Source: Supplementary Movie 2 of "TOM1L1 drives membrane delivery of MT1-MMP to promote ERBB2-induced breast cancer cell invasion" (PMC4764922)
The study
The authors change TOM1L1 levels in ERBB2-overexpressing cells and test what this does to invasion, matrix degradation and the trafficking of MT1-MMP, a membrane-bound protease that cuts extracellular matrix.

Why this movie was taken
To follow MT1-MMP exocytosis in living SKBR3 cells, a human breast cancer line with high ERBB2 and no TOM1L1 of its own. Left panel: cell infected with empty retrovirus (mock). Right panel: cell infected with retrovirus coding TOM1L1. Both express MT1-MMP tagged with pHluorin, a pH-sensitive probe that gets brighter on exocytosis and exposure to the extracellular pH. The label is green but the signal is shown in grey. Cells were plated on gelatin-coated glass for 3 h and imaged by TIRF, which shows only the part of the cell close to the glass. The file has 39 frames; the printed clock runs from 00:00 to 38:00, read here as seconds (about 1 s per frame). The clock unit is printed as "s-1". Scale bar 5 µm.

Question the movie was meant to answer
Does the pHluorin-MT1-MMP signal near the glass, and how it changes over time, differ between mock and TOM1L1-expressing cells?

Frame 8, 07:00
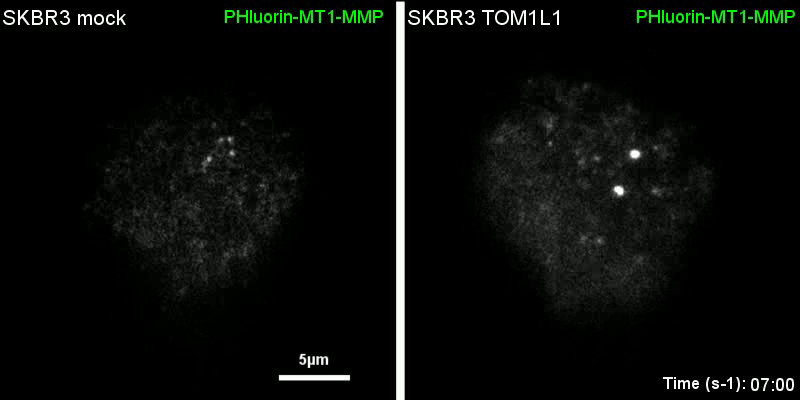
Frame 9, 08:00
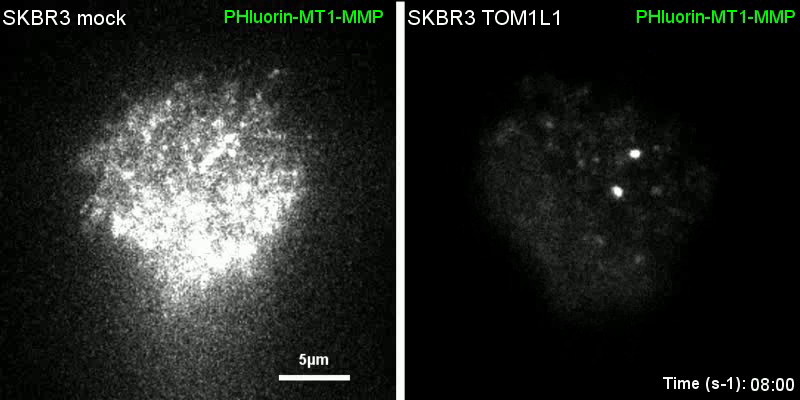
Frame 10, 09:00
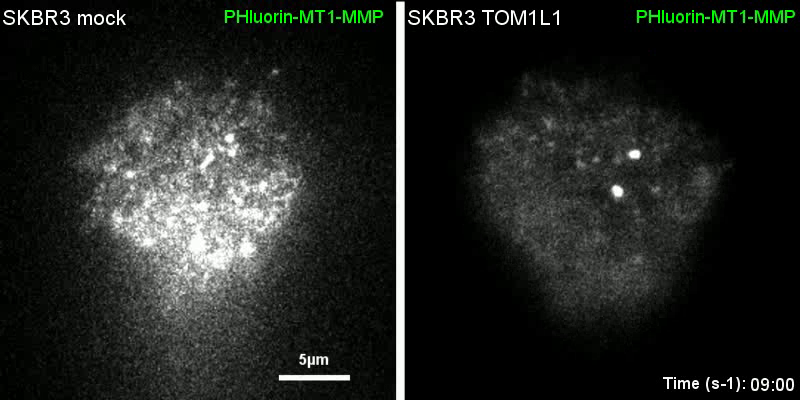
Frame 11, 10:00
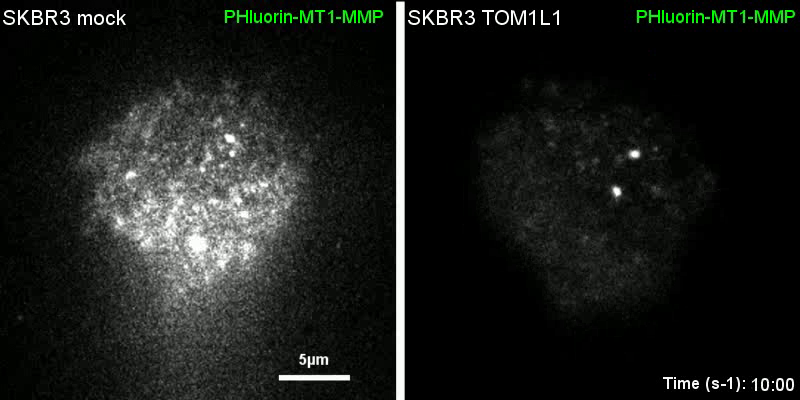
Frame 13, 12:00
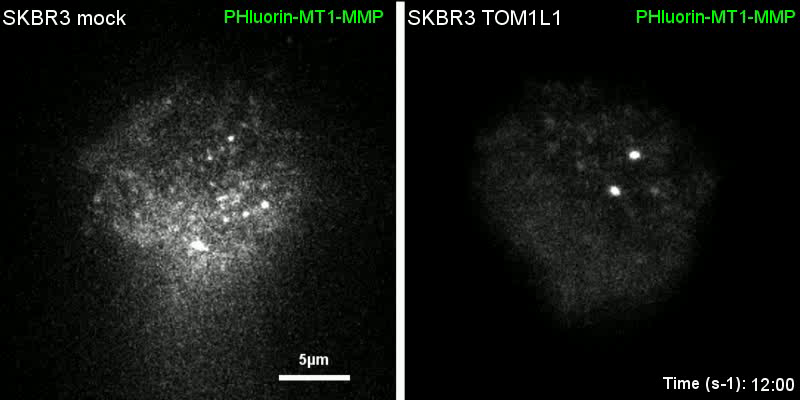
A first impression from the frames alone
Mock cell keeps several fixed MT1-MMP sites that dim and re-light in place for about 20-30 s. Seen in frames: spots recur within a few tenths of a micrometre of the same positions. The upper central one is traceable from about frame 6 to 29. The right-side spot is seen in many frames from 13 to about 37. The left-edge one runs from about frame 9 to 33. The lower rod remnant fades after about frame 19 and a faint spot is back at its place in frame 27. This qualifies the notes and summary, which describe the mock puncta as shorter-lived: some signals are brief but their places are not. Inference: the sites could be tethered endosomes bobbing in the evanescent field, surface clusters at matrix contacts, or docking/fusion hot spots used more than once. If so, the difference from the TOM1L1 cell may be in brightness at held sites more than in having held sites at all.

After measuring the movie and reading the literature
Control cell also keeps fixed protease spots
One control breast cancer cell without TOM1L1 holds protease spots at four fixed places near the glass for roughly 20-30 seconds; one of the spots clearly dims and recovers, one is steady, and for the rest blinking cannot be settled.

Two limits come first. Blinking beyond noise is shown at one of five sites, and what the spots are cannot be tested here. Everything in SKBR3 rests on one mock cell.

MT1-MMP must reach the cell's lower surface to cut matrix. The paper uses a pH-sensitive tag and TIRF to argue that TOM1L1 increases this delivery; the mock cell is the comparison. The first reader noticed that the mock cell also keeps MT1-MMP at fixed places that dim and re-light.

The fixed places are real at four of five sites. Upper, left, lower and right positions hold a spot in 19-23 of 30 frames; randomised positions never exceed 7, and the same measure gives 29 and 27 for the two obvious TOM1L1 spots. Drift is negligible. The rod remnant is no better than the chance maximum.

Re-lighting is mixed. I injected steady artificial spots, matched in fading and noise, and also spots with known dips to learn what the test can see. The left-edge spot varies more than steady spots do (p=0.003); its flux roughly halves and returns without going dark. The lower spot is steady, with good power. The upper spot has no full blackouts, though half-dips could be missed. The right spot and rod are too weak to judge. The simplest account is persistent structures that fade at their own rates, with weak ones slipping below the visible threshold, and one carrier perhaps moving towards and away from the glass. Repeated fusion at one place has little support but is not excluded.

At frame 9 the mock panel brightens more than tenfold and haze appears outside the cell. Three sites become clear only then, so their start times may be optical. The upper site arrives in frame 6.

In the 3T3-neu movie both cells hold fixed places, mostly in the bright cell centre, and at 10 Hz dark gaps with return are no commoner there than elsewhere (1 of 16 places). So having held sites does not need added TOM1L1 in the cells seen. Whether the SKBR3 difference is one of brightness is untested, since the panels share no intensity scale.

The paper says SKBR3 bursts are more stable than those in 3T3-neu, and its Supplementary Fig. 8a shows several mock spots without arrowheads, in a projection that removes time. Tagged MT1-MMP is already known to be resupplied at fixed invadopodia with a 26 s component and to form surface puncta near clathrin coats. This qualifies the control; it is not a new phenomenon.

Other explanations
(1) Tethered carriers bobbing in the evanescent field, about 0.2 overall and the leading reading for the left site: its flux halves and recovers and its fitted position shifts by about 0.1-0.2 um. Against it as a general account: the lower site is steady. Untested: needs a pH-insensitive tag or two TIRF depths.
(2) Fusion hot spots used repeatedly, about 0.07: predicts a dark gap then a bright spreading flash in one place. Only weak candidates are the rod in frame 27 and the right site after 23; both sites have low power, so this is not excluded. In Movie 3 the flash at (264,132) occurs once and does not return. Events shorter than 1 s in SKBR3 cannot be tested.
(3) Optical or display artefact, about 0.13: fixed dirt or a camera pattern is unlikely, because sites have different time courses and a carrier moves nearby, and the upper site begins in frame 6 before the step. But the start of three of five sites coincides with the frame-9 step and may be optical. Panel-wide flicker of up to 13% explains part of the upper site's variation.
(4) Chance overlap of unrelated spots: rejected for 4 of 5 sites against independent random positions; not rejected for the rod remnant. A fixed cell texture would also beat this null, so occupancy alone does not prove a vesicle.

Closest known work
Nearest: PMC3325185 (passages read): pHluorin-MT1-MMP at single invadopodia, FRAP recovery constants 26 s and 259 s, mainly by vesicle transport. Same: a fixed MT1-MMP surface site resupplied in place over tens of seconds. Differs: SCC61 cells, marked invadopodia, recovery after bleaching.
PMC8425857 (passages read): dotty surface MT1-MMP-pHluorin close to clathrin-coated pits in starved MDA-MB-231 cells; in TIRF the stable objects (>295 s) are the coats. Differs: puncta lifetimes of the protease itself are not given in the passages read.
PMC6814785 (passages read): surface MT1-MMP-pHluorin at Tks5 invadopodia on collagen, in stained images.
PMC6599030 (passages read): pHluorin-MT1-MMP by TIRF, 1 frame per s; dots that appear and disappear within a few frames are scored as exocytosis, which would leave out long-held spots.
PMC4764922, the source (passages read). PMC3667784 not opened (abstract).
Left as new: only that 1 SKBR3 mock cell without TOM1L1 holds four such places, one of which fluctuates.

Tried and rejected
Drift as the cause of apparent movement or fixity: too small. Chance re-occupancy: rejected for 4 of 5 sites. Panel-wide flicker: explains some of the upper site's variation but not the left site. Uniform bleaching as the only cause of fading: rejected, as rates differ by site. Absolute brightness comparison between panels: dropped, because scaling differs and the TOM1L1 spots saturate. My first reading, that blinking is noise at four of five sites and that Movie 3 shows continuity at 10 Hz, was too strong: the power test shows rod and right cannot be judged, and a check used 1 s averages; the 10 Hz test is a check.

